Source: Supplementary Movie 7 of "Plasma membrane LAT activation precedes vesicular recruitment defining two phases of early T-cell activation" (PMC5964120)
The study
The authors use fast, high-resolution light microscopy and correlative electron microscopy on Jurkat T cells (a human T-cell line) to ask how two pools of LAT, one at the plasma membrane and one in intracellular vesicles, each contribute to T-cell receptor signalling.

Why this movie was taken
Other films used T cells dropped on antibody-coated glass; this one uses a more physiological cell-to-cell contact. A Jurkat cell expresses LAT-neon green (green) and Halo-VAMP7, a vesicle marker that partly overlaps with intracellular LAT (red). It is mixed with Raji B cells pulsed with the superantigen SEE and labelled with the dye PKH26 (blue), standing in for antigen-presenting cells; two Raji cells are involved. No inhibitor is mentioned. Lattice light sheet microscopy, single rendered 3D view. The printed clock runs from 00:00:00 to 00:08:36, apparently h:min:s. The zoom changes: the scale bar is 10 µm in the first frame and 5 µm in the last.

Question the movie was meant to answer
Where are LAT and VAMP7 in the T cell, and how do their distributions change over time, as it meets B cells?

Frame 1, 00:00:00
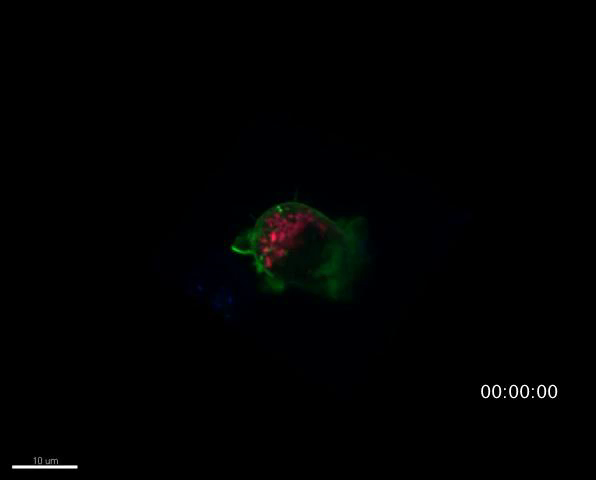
LAT is the scaffold that carries T-cell receptor (TCR) signals onward. In T cells generally, SEE bridges MHC class II on the Raji cell to the TCR, Lck and ZAP-70 become active, and ZAP-70 phosphorylates LAT, which then gathers PLCγ1, Grb2 and Gads–SLP-76 to drive calcium, Ras and actin responses. LAT sits both in the plasma membrane and in vesicles, and VAMP7, a vesicle SNARE that controls transport of LAT vesicles to the synapse (PMC7916135), marks part of the second pool. The film asks which pool reaches a B-cell contact, and when.

The Jurkat cell already has LAT along its surface and in membrane spread to both sides: a short, bright process near the first Raji cell, and a much broader, dimmer, folded veil on the opposite flank. PKH26 shows the first Raji as internal spots inside a very faint round outline, which reaches the T cell, so the two are probably touching or nearly so. LAT brightness here need not mean recruitment: ruffles are LAT-bright even in the study's unstimulated T cell (Supplementary Movie 3). A settled synapse is not evident. VAMP7 vesicles are packed on the process side, beside a dark region that is probably the nucleus. Few spots carry both labels, so most VAMP7 compartments hold little detectable LAT. The vesicles' bias could be early polarisation or where the centrosome and Golgi already lay; one frame cannot tell.

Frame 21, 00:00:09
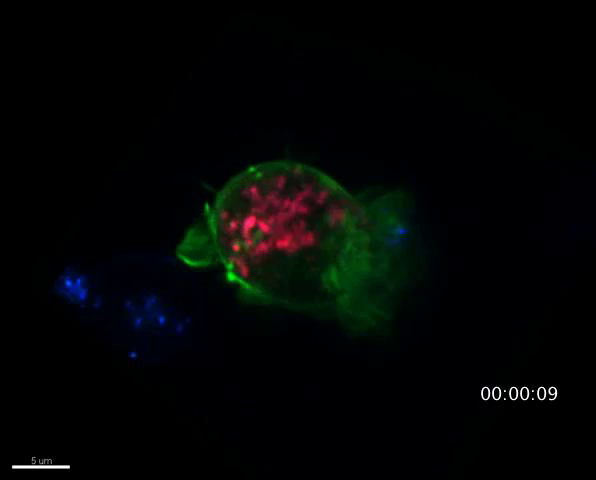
The Jurkat cell is probably still probing its surroundings, with LAT already in the membrane it uses to do so. Its process toward the first Raji cell now shows as a broader, folded sheet, and LAT is bright at the sheet's base and along the adjoining membrane. Actin-driven ruffling could reshape membrane in seconds, and stacked folds would brighten LAT without any recruitment.

VAMP7 compartments now extend across more of the cell and over part of the dark, presumed nuclear region, so their one-sided bias looks weaker. Some cluster around small LAT spots, close to them but mostly not merged. Vesicles can travel microns in nine seconds, but all three labels brightened together by about a third or more, so a change in illumination or imaged depth may explain much of this; it is not evidence of vesicle delivery.

PKH26 now outlines the first Raji faintly as a round cell about 10 µm across, its edge meeting the T cell just beside the process. Contact there is therefore likely. On the opposite side a PKH26 spot lies within the LAT-bearing veil, probably the second Raji, mostly overlapped by T-cell membrane.

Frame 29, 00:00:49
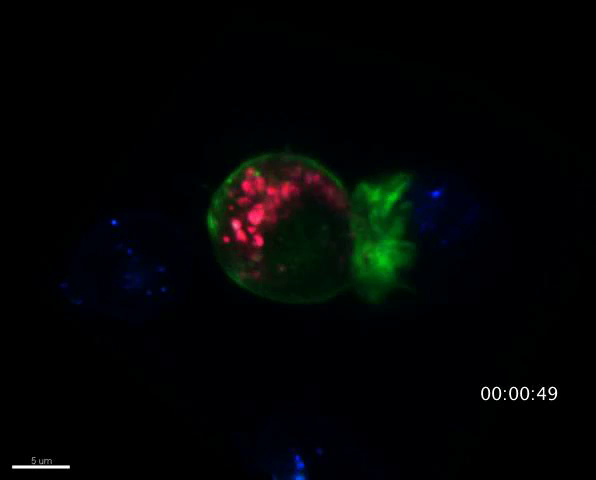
The Jurkat cell appears to withdraw its process from one Raji cell and concentrate its membrane activity on the other. The LAT-bearing process beside the first Raji shrinks and is gone by about 24 s, so it was probably exploratory, although the first Raji's faint outline stays within about 1 µm of the T cell. On the opposite side, the diffuse LAT veil becomes a bright, folded collar by 44–49 s, about 8–9 µm long. Meanwhile the second Raji's faint body comes out from under the veil, its exposed area growing from about 15 to 60 µm², until its edge lies directly against the collar. The veil may have drawn back off it, or the Raji may have shifted in depth. The view itself does not turn, so the collar forms by real movement of the cells and their membrane. Actin-driven ruffling could gather membrane this quickly. Stacked folds would also brighten LAT, so recruitment by TCR signalling is not shown.

VAMP7 compartments now lie mostly away from the collar, with the dark, presumed nucleus between, so their one-sided bias returns. Only a sparse arm reaches along the cortex toward the collar's base. LAT at this contact therefore looks mainly like the plasma-membrane pool, with no visible mass delivery of VAMP7 vesicles yet.

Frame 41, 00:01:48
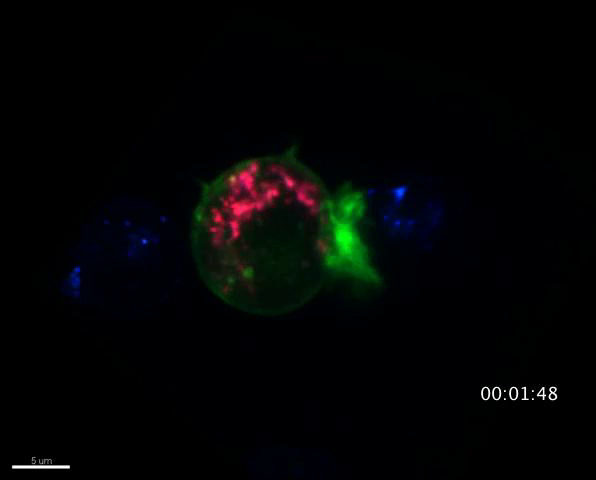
The Jurkat cell is settling its LAT-rich membrane against the second Raji cell. The broad, two-lobed collar narrows after about 1:08 and shortens from about 9 to 7.5 µm. By 1:38 its outer face is concave toward the Raji, with pointed edges reaching forward, as if cupping it. By 1:48 it is more compact and brightest at its centre. The Raji's faint PKH26 outline meets the collar's outer face, and its bright spots lie deeper inside the cell, so this is a cell–cell contact rather than a gap. Actin-driven spreading probably shapes the cup. The bright centre could be LAT recruited by TCR signalling, but compacted folds would look the same.

VAMP7 compartments start to reach the contact without moving there en masse. The sparse arm along the cortex becomes more continuous, and from about 1:28 a few small VAMP7 spots lie just inside the collar's base. Microtubule transport is a plausible cause. Most VAMP7 stays around the other side of the presumed nucleus, about 8 µm from the brightest LAT, so plasma-membrane LAT still gathers ahead of the bulk vesicle pool. A few internal LAT spots persist away from the contact, some overlapping VAMP7.

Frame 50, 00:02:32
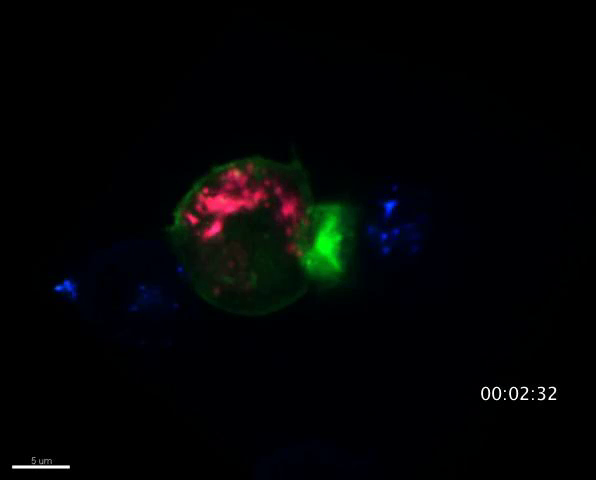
The Jurkat cell is consolidating its LAT-rich membrane against the second Raji cell as VAMP7 compartments edge closer. The collar shortens from roughly 8 to 7 µm, and its forward points give way to a flatter outer face by 2:27, with LAT still brightest in a central ridge. LAT gets slightly brighter while the collar's area stays near 16–17 µm², so the signal is becoming denser. Actin remodelling probably flattens the collar, as in a maturing synapse; folded membrane could still account for the ridge. The Raji's faint outline stays pressed to its outer face.

The VAMP7 arm now descends along the cortex as a string of separate spots, reaching the collar's base from about 2:17. Their stepwise extension fits microtubule transport around the presumed nucleus, but fusion is not shown. The bulk pool stays about 8 µm away, so LAT still leads. Opposite, the first Raji's faint outline comes up against the T cell again, and the T cell briefly extends a small LAT-bearing protrusion around 2:17 as the Raji's PKH26 spots shift and one comes to lie beside the cell, perhaps renewed probing.

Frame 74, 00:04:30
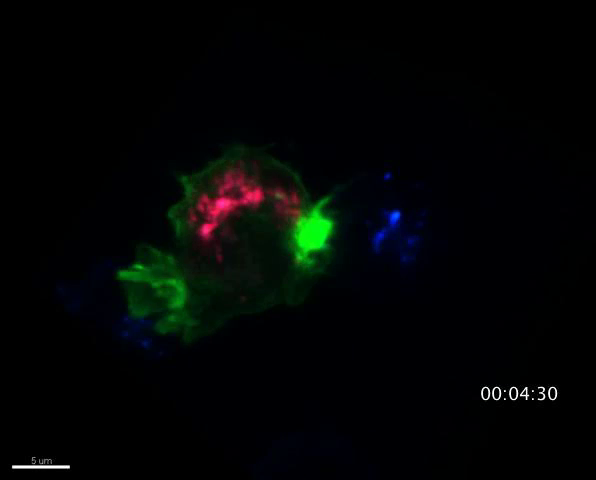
The Jurkat cell now engages both Raji cells, building up LAT at the second while spreading new membrane onto the first. At the second Raji, the whole collar shortens only slightly, from about 7 to 6 µm, but its bright core, already about 4 µm long, widens from about 1.7 to 2.8 µm. The core is uniformly bright by 3:11 and stays so, and the collar's share of the cell's visible LAT rises until 3:51. A growing, persistent core at steady contact area makes LAT recruitment by TCR signalling more plausible, though drawn-in folds could contribute and display saturation hides further gain.

Meanwhile, the cell ruffles along its far side from 2:52, then extends a LAT-bearing process onto the adjoining first Raji by 3:51. Over the next 20–30 s the process opens into a folded, cup-like sheet overlying that Raji, in line with the renewed probing I suggested. Rapid actin assembly probably drives this growth.

VAMP7 is not detectable in the new sheet, so its LAT is probably plasma-membrane LAT. When the older core becomes dense, most VAMP7 is still about 8 µm away. By 4:30 that distance falls to about 6 µm, mainly because the core moves along the T cell toward a nearly stationary pool. A few mixed-label spots at the collar's base hint at limited arrival, without showing fusion.

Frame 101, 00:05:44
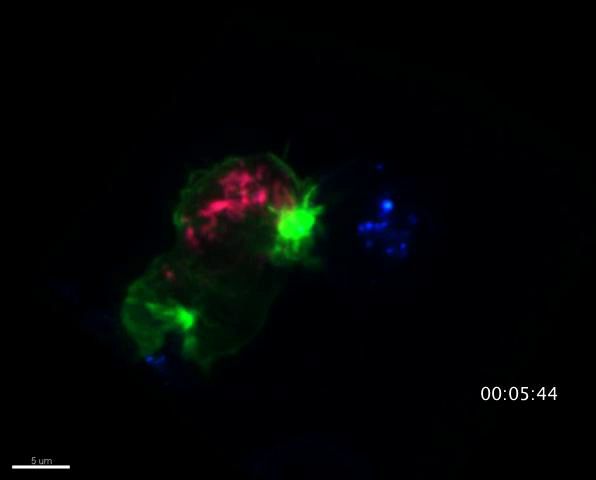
The Jurkat cell appears to be building a second contact while keeping LAT concentrated at the first. Its folded sheet at the first Raji gathers LAT into a band by 5:14, then a compact focus about 2 µm wide by 5:34, at the head of a notch facing that Raji's PKH26 spots. The cell body lengthens toward this side and gains a waist, probably through actin-driven spreading. The focus may be TCR-driven LAT recruitment or converging folds. The first Raji now lies partly outside the imaged volume, so the outer part of this contact is cut off.

A single VAMP7 spot near the new sheet's base, evident from 5:34, remains about 4 µm from the focus, and bulk VAMP7 stays in the opposite lobe. LAT therefore concentrates here without visible vesicle delivery, again favouring the plasma-membrane pool.

At the older contact, LAT keeps its dense core, and spikes radiate from it, some running along the second Raji's faint outline. The core and the bulk VAMP7 pool draw together: their typical separation falls from about 6 to 4.5 µm, and VAMP7 within 3 µm of the core rises from about a tenth to a quarter of the total. The core does most of the moving. Small LAT spots amid VAMP7 border its inner side around 4:55–5:14, and the VAMP7 arm then sits within about 1 µm. This strengthens the case for vesicle approach, but not fusion.

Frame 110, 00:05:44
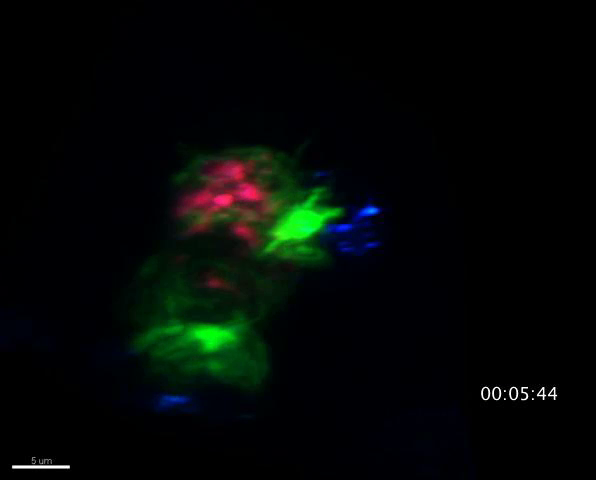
No biological time passes here: the clock holds at 5:44 while the reconstructed cells are turned, so the shape changes are new viewpoints, not cell behaviour. They do test earlier readings. At the older contact, LAT remains a dense, spiked core from both angles, and the spikes reach toward the second Raji cell. A single fold seen edge-on should open and dim when turned, so a real local accumulation becomes more likely, though a crumpled cluster of membrane is still possible.

The Raji's PKH26 spots now appear almost beside this core, but only because the Raji is swinging in front of or behind it. The better evidence for contact is the side-on view before the turn: the Raji's faint outline, about 10–11 µm across, meets the core directly, and the bright spots lie about 4 µm deeper inside the Raji. At the newer contact, the notch resolves into a broad LAT-bearing sheet facing the first Raji, with the bright LAT on its inner side, consistent with a cup. That Raji's PKH26 is flattened against the edge of the imaged volume, so only part of it is recorded.

Bulk VAMP7 stays apart from both LAT accumulations, and the lone spot remains about 5 µm from the newer one. The arm looks less tightly apposed to the older core from this angle; axial blur limits finer judgement.

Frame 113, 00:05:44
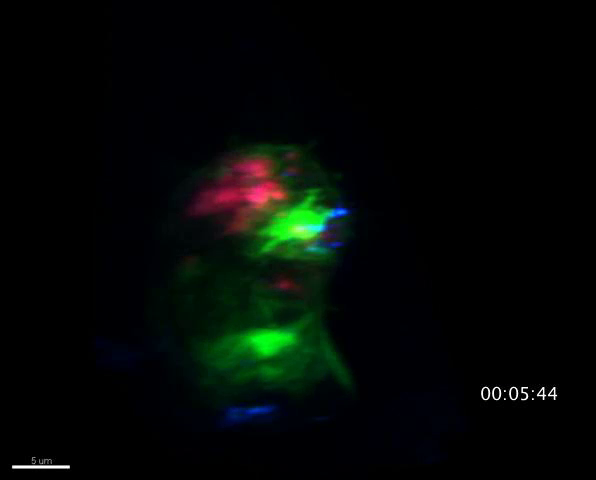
The T cell still shows no new behaviour: the clock stays at 5:44 while the view turns further, so this only tests the arrangement of its two contacts. VAMP7 at the end of the arm now appears merged with the older LAT core, but it slid across from the core's inner side while the second Raji cell's PKH26 slid over it from the other. Such opposite shifts mean they lie at different depths, so the overlap is not evidence of fusion or of LAT and VAMP7 sharing a compartment. PKH26 overlying the core is likewise projection; contact rests on the Raji's faint outline seen side-on.

At the newer contact, the LAT focus stays compact as the view turns, so a local accumulation looks more likely than a single fold seen edge-on, though converging folds remain possible. A flank of its sheet now appears as a thin edge reaching toward the first Raji, fitting a cup. The lone VAMP7 spot stays about 5 µm away, so that separation is real.

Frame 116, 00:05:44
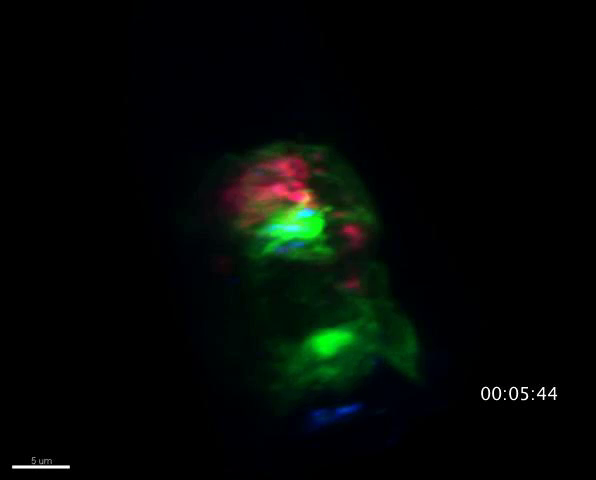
The T cell is still held at 5:44 while the view turns, so nothing here is new behaviour, but the layers at the older contact become clearer. The VAMP7 compartments that seemed merged with the LAT core emerge beyond its edge as a distinct cluster, already about 2 µm away in projection, confirming that the overlap was line-of-sight. The second Raji cell's PKH26 moves across the core the opposite way, which places dense LAT between the Raji and this VAMP7 cluster. That order fits LAT at the synaptic plasma membrane with vesicles in the cytoplasm behind it, and agrees with the side-on view, where the Raji's faint outline meets the core. How far behind the vesicles lie cannot be read from this nearly face-on view. The bulk VAMP7 now overlaps a LAT spike at its edge, but that too may only be projection.

At the newer contact, what I called a thin edge opens into a broad LAT-bearing sheet flanking the first Raji, so it was a lamella seen edge-on, consistent with a cup. The LAT focus stays compact, and the lone VAMP7 spot remains about 5 µm away.

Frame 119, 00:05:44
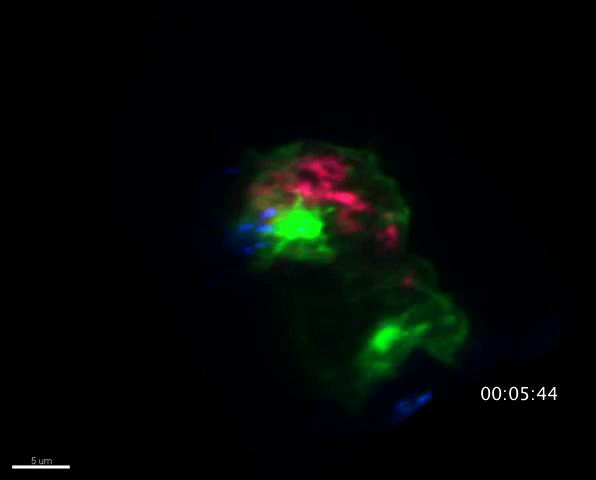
The T cell remains paused at 5:44 while the view turns, but the older contact now appears more side-on. The second Raji cell's PKH26 slides off the LAT core and ends against its outer flank, while VAMP7 lies on the core's inner side. This view strengthens the order I proposed: Raji membrane, then dense LAT, then T-cell vesicles. The core stays compact and spiked, making a single edge-on fold still less likely. Where a LAT spike met bulk VAMP7, most of the overlap separates, so it was largely projection.

The VAMP7 cluster that stood about 2 µm from the core in projection is now at least 5 µm away, too far to belong to the synapse; it is the far end of the pool around the presumed nucleus. A dimmer patch emerges nearer, about 2 µm off, joining a broken band of VAMP7 that is probably endosomal.

At the newer contact, LAT streaks link the focus to the flanking sheet, which arches toward the first Raji; the lone VAMP7 spot remains about 5 µm away.

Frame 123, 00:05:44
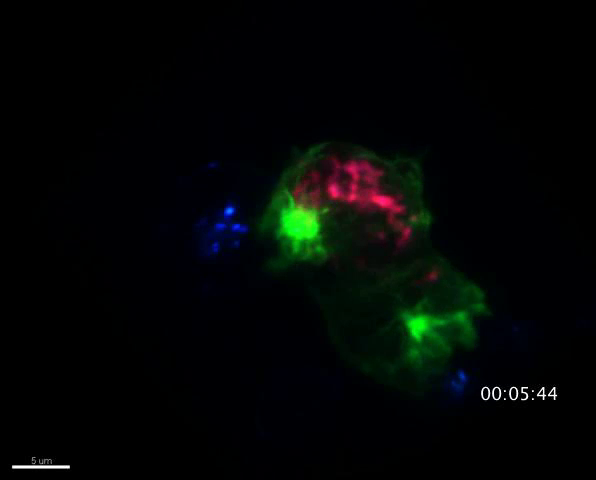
The T cell is still held at 5:44, so this turn adds structure, not behaviour. At the older contact the dense LAT core survives another angle, and the second Raji cell's PKH26 spots now stand about 3 µm from it. The gap is not empty: the Raji's faint rounded outline fills it and reaches the T cell's edge, since most of the dye sits in internal spots. A fainter LAT-bearing membrane overlaps the line between core and Raji in this slightly oblique view, so contact is likely but best judged fully side-on.

The mixed LAT–VAMP7 patch beside the core resolves mostly into VAMP7 compartments that cross to the other side of a LAT spike, so much of that overlap was depth. These lie within 1–2 µm of the core in projection, whereas the inner patch that stood 2 µm away in the previous view is now about 5 µm off. Bulk VAMP7 still arcs around the presumed nucleus.

At the newer contact, LAT ridges radiate from the focus into the sheet, making converging folds more plausible without excluding recruitment; the lone VAMP7 spot stays 4–5 µm away.

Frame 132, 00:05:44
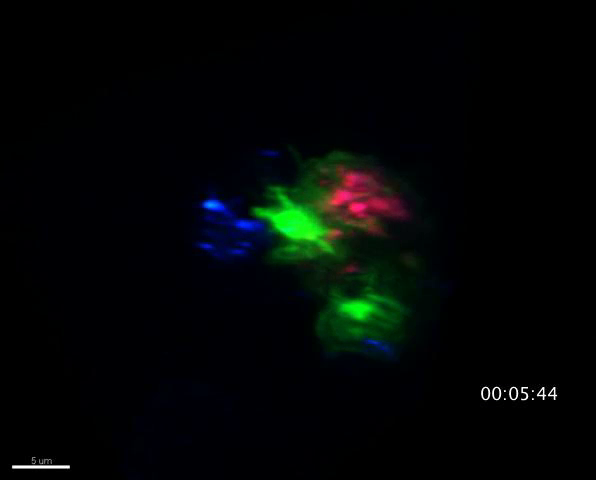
The T cell is still held at 5:44, so it shows no new behaviour, but this turn brings both contacts into a more revealing orientation. Early in it the older contact is seen fully side-on from the far side: the LAT core protrudes from the rounded T cell and meets the second Raji's faint outline directly, with no visible space between. The core is therefore at the cell–cell interface, as expected of synaptic membrane, and VAMP7 begins about 1 µm behind it. As the turn continues, the core changes from round to spindle-shaped and the PKH26 spots come within 1–1.5 µm of its spikes; that narrowing is foreshortening, and axial blur probably exaggerates the spindle, since the spots stretch too.

The VAMP7 spot now touching an inner LAT spike is the far end of the arc around the presumed nucleus. It lay about 9 µm from the core in the previous view, so this apparent docking is projection. Bulk VAMP7 remains behind the core, away from the Raji.

At the newer contact, the LAT-bearing sheet turns into a rounded, ridged face, with the first Raji's PKH26 now overlying its edge. Cup-like spreading still fits, and the ridges favour folds contributing to the compact focus. The lone VAMP7 spot stays separate.

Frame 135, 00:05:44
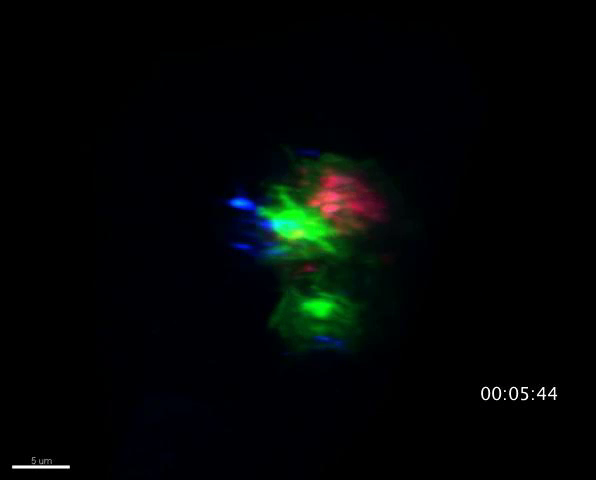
The T cell is still held at 5:44, so this turn shows arrangement rather than behaviour. At the older contact, the second Raji cell's PKH26 slides across the LAT core's outer flank while the VAMP7 spot from the far end of the arc crosses the core the opposite way. These opposing shifts put Raji membrane and VAMP7 on opposite depth sides of a core that barely moves. That repeats the order Raji, dense LAT, T-cell vesicles, and makes the mixed LAT–VAMP7 signal within the core another line-of-sight overlap, not fusion. Bulk VAMP7 also seems to close on the core, but by rotation.

The newer contact shifts the same way as VAMP7, so the two LAT accumulations probably occupy different faces of the T cell, each toward its own Raji. The first Raji's PKH26 now lies more directly beyond the compact LAT focus, across the spread sheet, as expected for a cup. The lone VAMP7 spot remains separate, about 3.5–4 µm from the focus in projection.

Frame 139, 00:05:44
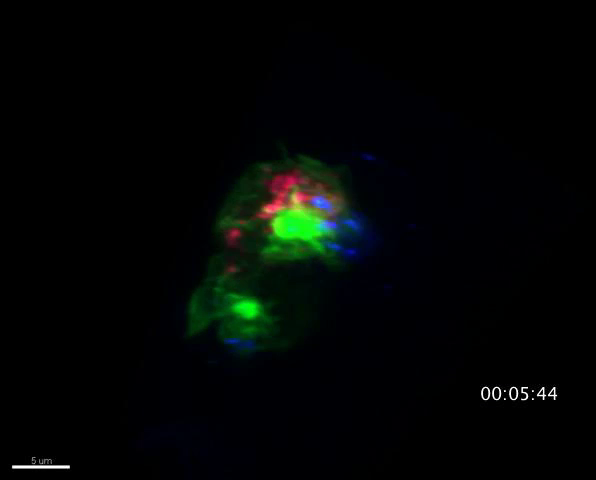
The T cell is still held at 5:44, so the turn only reveals arrangement. At the older contact, the second Raji cell's PKH26 crosses the LAT core from one flank to the other, while VAMP7 shifts the opposite way. This again supports the order Raji membrane, dense LAT, T-cell vesicles. The VAMP7 spot that tinted the core emerges about 3 µm from its edge, confirming that it was never docked there.

The core changes from a spiky spindle to a smoother oval about 4 µm long. LAT accumulation therefore remains more likely than a single fold, and the spindle was partly viewpoint. Bulk VAMP7 resolves into separate clusters bordering the core, with mixed signal where a LAT spike crosses them. This could be nearby vesicles carrying LAT, but earlier overlaps of this kind separated on turning.

At the newer contact, the flanking LAT sheet opens broadly again and the focus stays compact, with the first Raji's PKH26 about 3 µm beyond it. The lone VAMP7 spot remains 3.5–4 µm away, so no vesicle delivery is evident.

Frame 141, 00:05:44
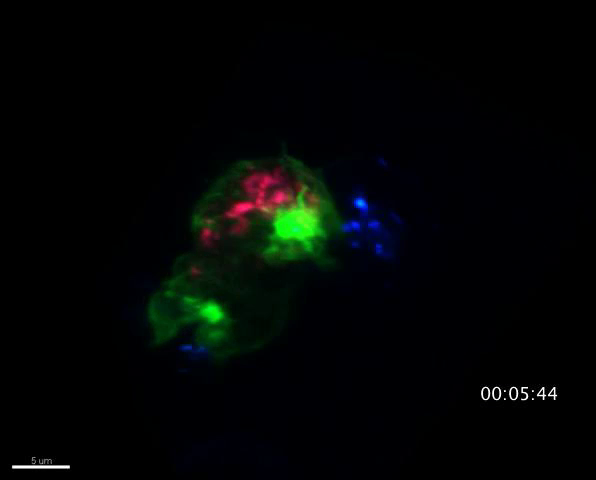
The T cell is still held at 5:44, so the turn shows arrangement only. At the older contact, the second Raji cell's PKH26 moves clear of the LAT core while VAMP7 shifts to the opposite side, giving a nearly side-on view that again supports the order Raji, dense LAT, bulk VAMP7.

The second Raji's faint outline overlaps the T cell's outer LAT-bearing membrane, as touching cells should. The core itself seems set back about 2 µm from the nearest PKH26 spot, with faint membrane between, but this view is oblique. The fully side-on view earlier in the turn put the core at the cell's edge against the Raji, so this set-back is probably projection, and the core is better read as synaptic membrane than as intracellular LAT.

The core looks rounder and spiky again. Its inner spike now stands mostly apart from the bright VAMP7 clusters, so much of their mixed signal was projection; a dim patch still borders it.

At the newer contact, the LAT focus stays compact, with the first Raji's PKH26 about 3.5 µm away and the lone VAMP7 spot about 4 µm away.

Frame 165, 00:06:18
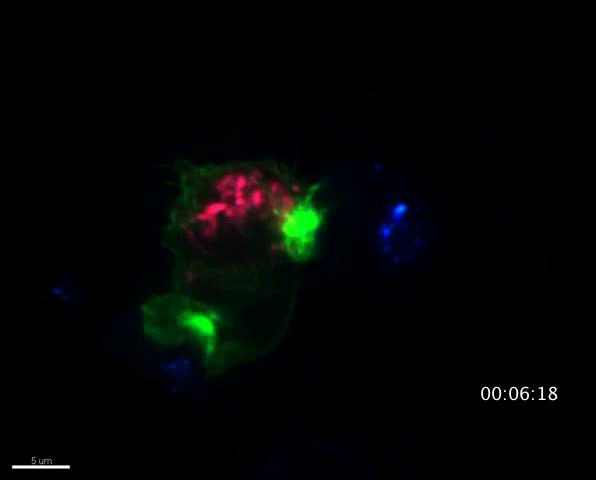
The Jurkat cell now reshapes its newer LAT accumulation while keeping the older one stable. The last of the turn at 5:44 brings the older LAT core back to the cell's edge, spikes facing the second Raji, whose faint outline lies directly against it. That fits synaptic membrane. The Raji's bright PKH26 spots stand about 4–5 µm from the core, deeper inside the Raji, so they do not mark the interface.

Once time resumes, LAT at the newer contact broadens from a compact focus by 5:58 into a crescent roughly 4 µm long by 6:18, curving around the side facing the first Raji as the sheet rounds up and the cell's waist fills in. This fits actin-driven cupping with LAT gathering along the interface, though folds may contribute. The first Raji is still partly outside the imaged volume. The older core's trailing skirt tightens.

Bulk VAMP7 stays in the older contact's lobe, with about a quarter of it within 3 µm of the core and a few compartments bordering the core's inner side, but no visible fusion. The lone spot near the newer sheet dims without approaching, so LAT spreads there without visible VAMP7 delivery.

